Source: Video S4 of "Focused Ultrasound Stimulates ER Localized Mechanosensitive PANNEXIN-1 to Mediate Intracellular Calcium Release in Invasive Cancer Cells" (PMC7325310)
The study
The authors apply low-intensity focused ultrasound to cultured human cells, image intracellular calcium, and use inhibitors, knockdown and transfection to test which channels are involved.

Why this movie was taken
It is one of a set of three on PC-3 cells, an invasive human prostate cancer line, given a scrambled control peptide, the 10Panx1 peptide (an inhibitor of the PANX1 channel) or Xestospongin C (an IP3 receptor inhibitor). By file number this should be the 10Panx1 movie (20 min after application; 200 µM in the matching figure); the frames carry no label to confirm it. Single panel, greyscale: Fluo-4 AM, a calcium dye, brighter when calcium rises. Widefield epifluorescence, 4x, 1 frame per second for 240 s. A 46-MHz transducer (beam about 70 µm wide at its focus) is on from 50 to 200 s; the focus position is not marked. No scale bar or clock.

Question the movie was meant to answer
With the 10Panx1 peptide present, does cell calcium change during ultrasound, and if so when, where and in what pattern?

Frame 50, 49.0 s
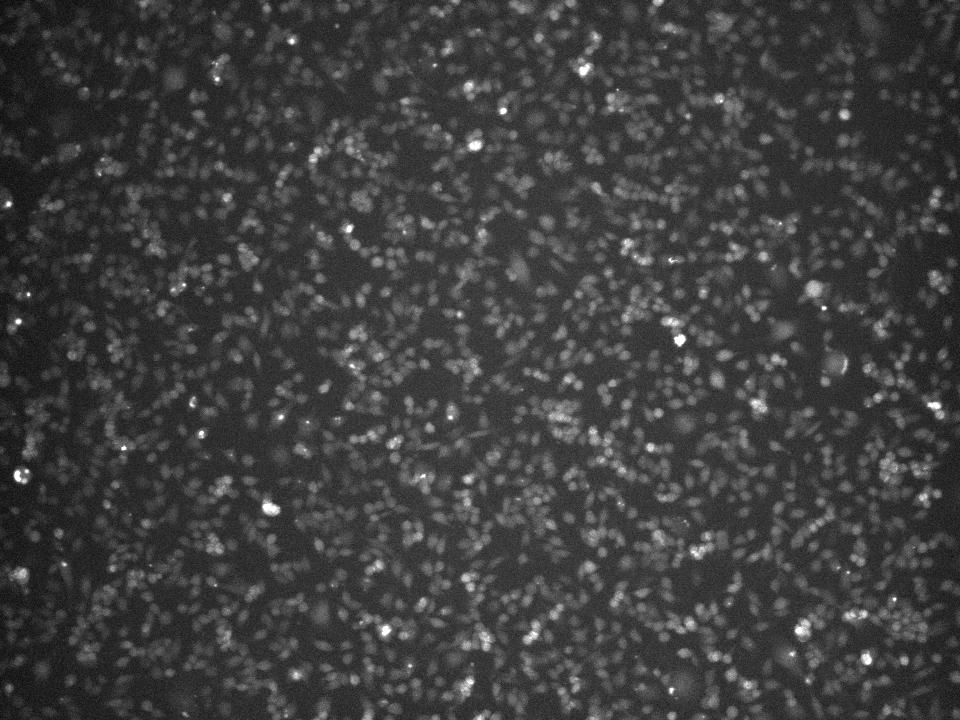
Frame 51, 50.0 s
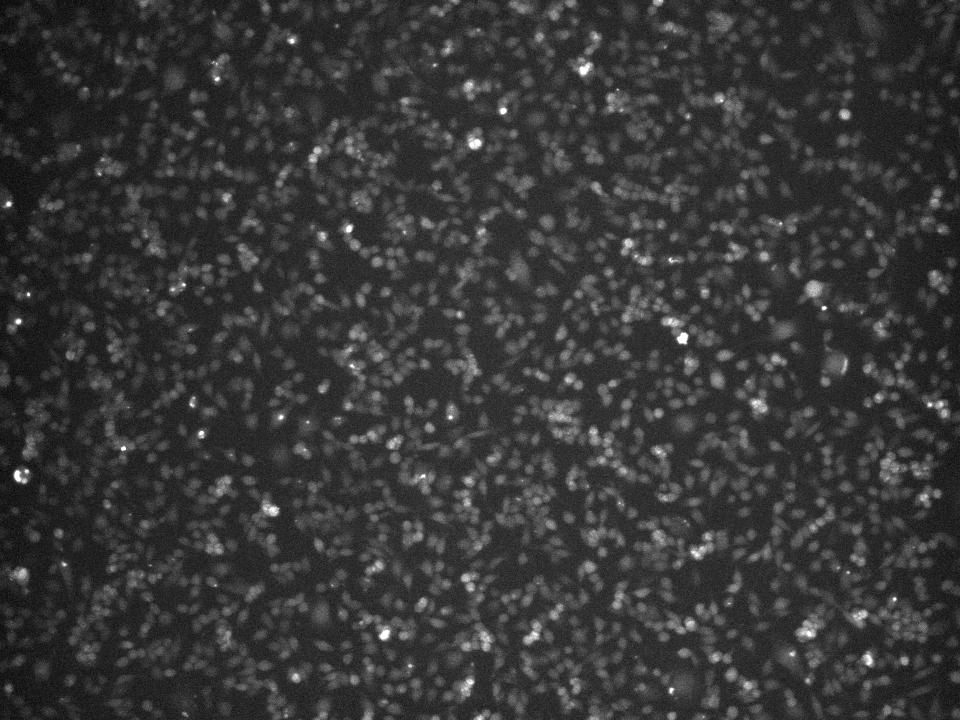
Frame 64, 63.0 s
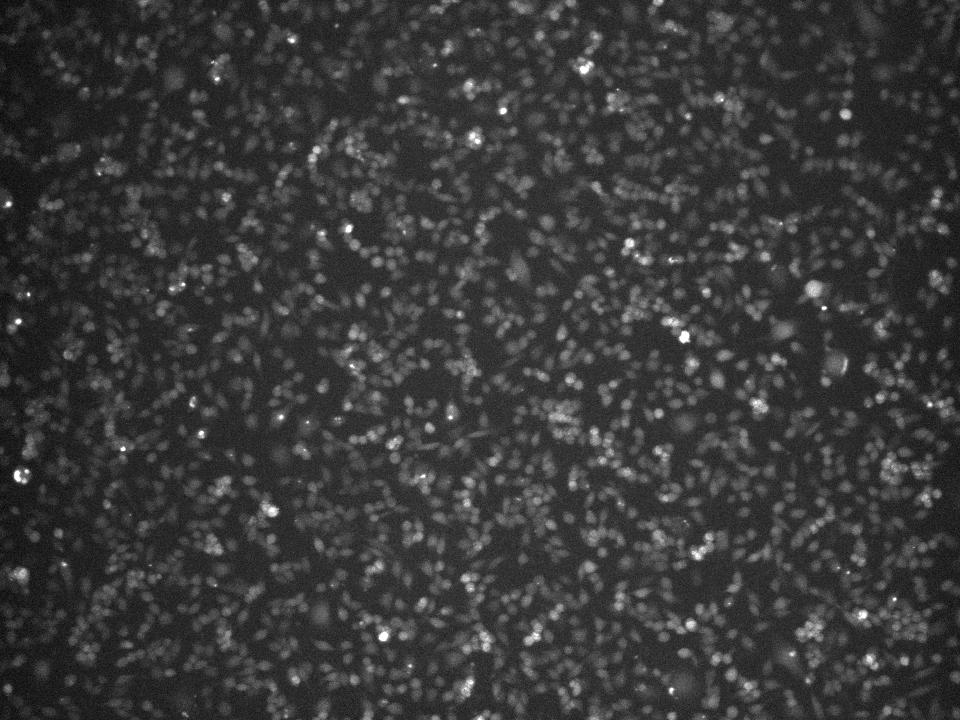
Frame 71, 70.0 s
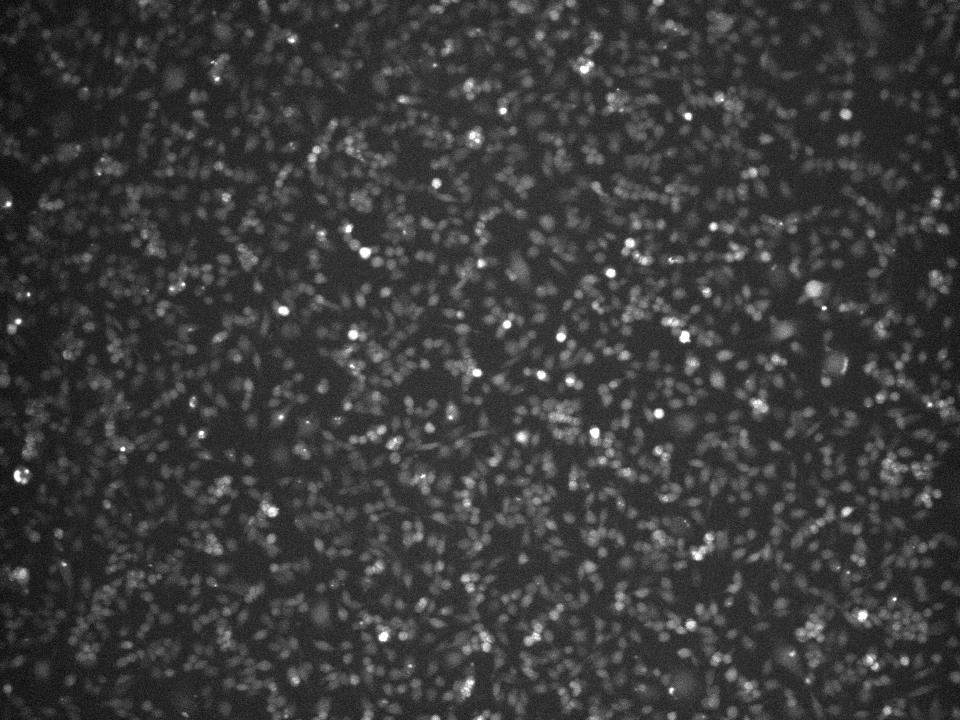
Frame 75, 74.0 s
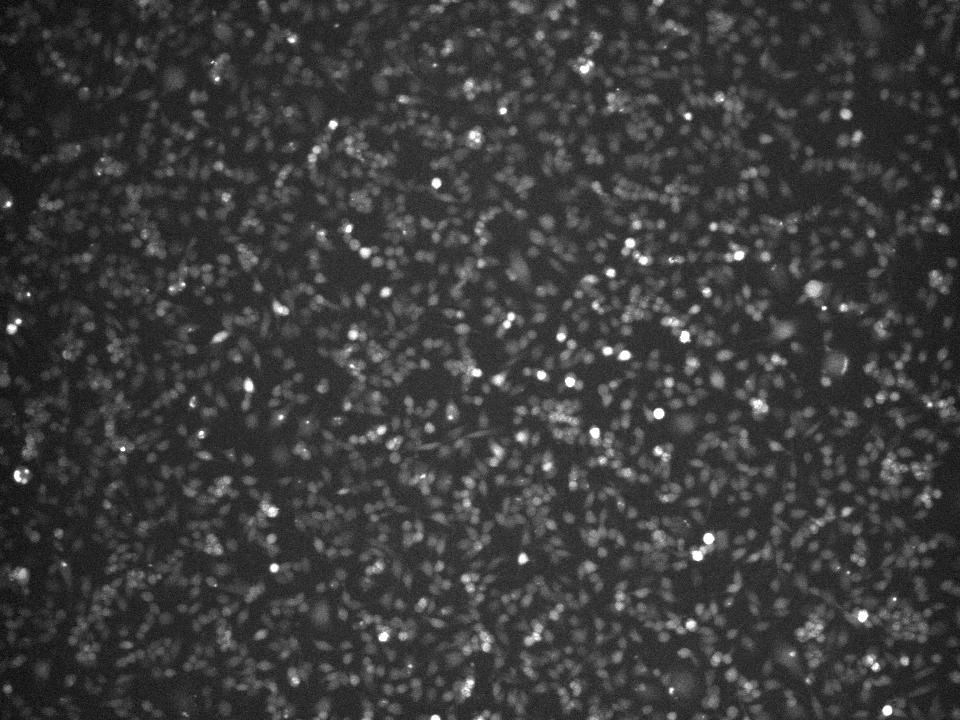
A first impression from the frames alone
Displaced cells seem to move outward from near the middle of the field, which may reveal the unmarked focus. By eye in the contact sheets, the clump above the middle moves up, the very bright cell on the right moves right and slightly up, the round cell below it moves right and down, and a bright cell toward the lower left moves slightly left and down. Traced back, these motions roughly converge near the middle of the layer. Radial outflow along the dish is expected where an acoustic jet meets a surface (established knowledge). If so, the focus lies near the middle while the densest calcium response sits to its right, so peak force alone would not set where cells respond. This rests on only four cells, and some shifts are very small.

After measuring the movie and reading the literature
Some cells shift outward when ultrasound starts
When the ultrasound comes on, about one in twenty tracked cells in this field shifts, nearly all of them outward from one point near the middle, and many creep back when it stops; this probably marks the beam position, but that was not tested.

First, what is missing: no movie has tracer beads, a registered focus or a flow block, so the cause of the motion and the focus position are inferred. The motion itself is measured.

The first reader saw four displaced cells pointing back to the middle. Over all cells in Video 4, 82 of 1,528 move more than one pixel around stimulus onset, against none in a pre-stimulus window; 77 of 82 point away from (465,351), and about five do not. A separate set of 185 sub-pixel movers gives (479,363). The jump comes between frames 50 and 51. Cells creep during stimulation and recoil afterwards; at offset 59 of 62 movers point inward, towards (458,376).

A lens effect had to be excluded, since this origin is near the optical centre. Displacement does not grow with radius, most neighbours stay put, and Video 1's onset origin is off centre at (405,326), although its offset interval is too wide to confirm that. The pattern repeats clearly in Videos 1, 3 and 5; Video 7 has eight movers, all outward. The HEK movie has six movers of 1,858 with mixed directions, plus one cell swept outward. An acoustic-streaming jet spreading along the dish fits best. Its origin is a reasonable, tens-of-pixels estimate of the focus, not a proven one.

The second claim is weaker. In Video 4 the first 97 calcium responders centre about 130 pixels from the origin, to the right. For the earliest 42 the result depends on normalisation: the plain fit is compatible with the origin, two alternatives are less so. Video 5 shows no significant offset in most fits; broader responder sets in Videos 1 and 3 also lean right, but light and dye increase that way too. Response still falls with distance from the flow origin, from 34% to 15%. That peak force does not set where cells respond is not shown. Displaced cells responded no more than matched still cells in three of four movies; Video 5 was the exception.

The paper's searched text does not mention streaming, shear or displacement, and Figs 1-3, S3 and S4 plot only response against distance and time. The group's 2017 paper noted moving debris and excluded surface waves. The nearest known result is streaming-driven displacement with the same creep and recovery in a 33-MHz device. What is left as new is the radial field in this assay, a practical focus estimate, and a caution that off-focus cells were also mechanically disturbed.

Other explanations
1. Optical parallax or magnification change. FOR: the V4 origin CI includes the frame centre, and V1's offset CI (x 394-553) also does. AGAINST: displacement does not grow with radius (rho 0.13, p 0.29), most cells stay fixed, motion creeps over tens of seconds, V1's onset origin is off centre (405,326; x 388-426) and V3's is too (x 379-472). 0.03.

2. Direct radiation force, side lobes or surface waves moving cells without flow. FOR: same onset; not tested here. AGAINST: reach of hundreds of px and a freed cell carried across the field. 0.1 as main driver.

3. Calcium-driven contraction. AGAINST: motion is immediate, median V4 calcium onset is about frame 90. 0.01.

4. Drift or handling. AGAINST: median drift 0.01 px, null 0 of the tracked cells. <0.01.

5. Uneven light or dye loading makes the right-hand calcium core. FOR: brightness and baseline signal rise to the right (rho 0.42, 0.26), and similarly in V3 and V5. AGAINST: with both as covariates the V4 first 97 remain at x 588. 0.4 as partial contributor.

6. Streaming shear recruits cells. FOR: V5 displaced cells responded more (22% v 9%, 142 pairs, p 0.005 uncorrected; motion can fake a response). AGAINST: no difference in V4 (32% v 27%, 164 pairs, p 0.40), V3 (76% v 76%, 243 pairs) or V1 (94% v 94%, 168 pairs). 0.15.

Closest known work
NEAREST: PMC7804118 (opened in passages): 33-MHz VD-SAW streaming shear displaces adherent HEK cells with a rapid step, creep and partial recovery, and drives Piezo1 calcium signals. Same: high-frequency ultrasound, the creep-recovery curve, calcium imaging. Differs: designed directional shear on single cells, no radial field. Left as new: the radial displacement field in this focused-ultrasound PC-3 assay and its use to estimate an unmarked focus.

PMC5545605 (opened in passages): same group's assay; calcium waves from the focus over >1 mm, surface waves excluded with Mylar, false positives from moving hyperfluorescent debris. Differs: no radial pattern in the passages, no match for streaming or shear.

PMC9583098 (opened in passages): streaming used to detach cells and measure adhesion; Lamb-wave device, no calcium or focus readout.

PMC11479296 (opened in passages): review of high-frequency microbeams; no streaming passage returned.

Abstracts only: PMC3368843, PMC13421962. The search covered openly licensed titles and abstracts only.

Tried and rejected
Drift, repeated frames and optical magnification tested and rejected as causes. Permuted vectors and pre-stimulus windows used as nulls. The onset background drop (about -15% in V4, -0.5% in V5) has no consistent centre and its cause is unresolved. V1 calcium centres are largely uninformative because 1,043 of 1,130 cells respond. Several covariate fits in a check did not converge (negative or very large differences), so no covariate loss value is relied on. The claim that earliest V4 responders sit at the origin is withdrawn as method-dependent. Displacement did not predict response in V1, V3 or V4.

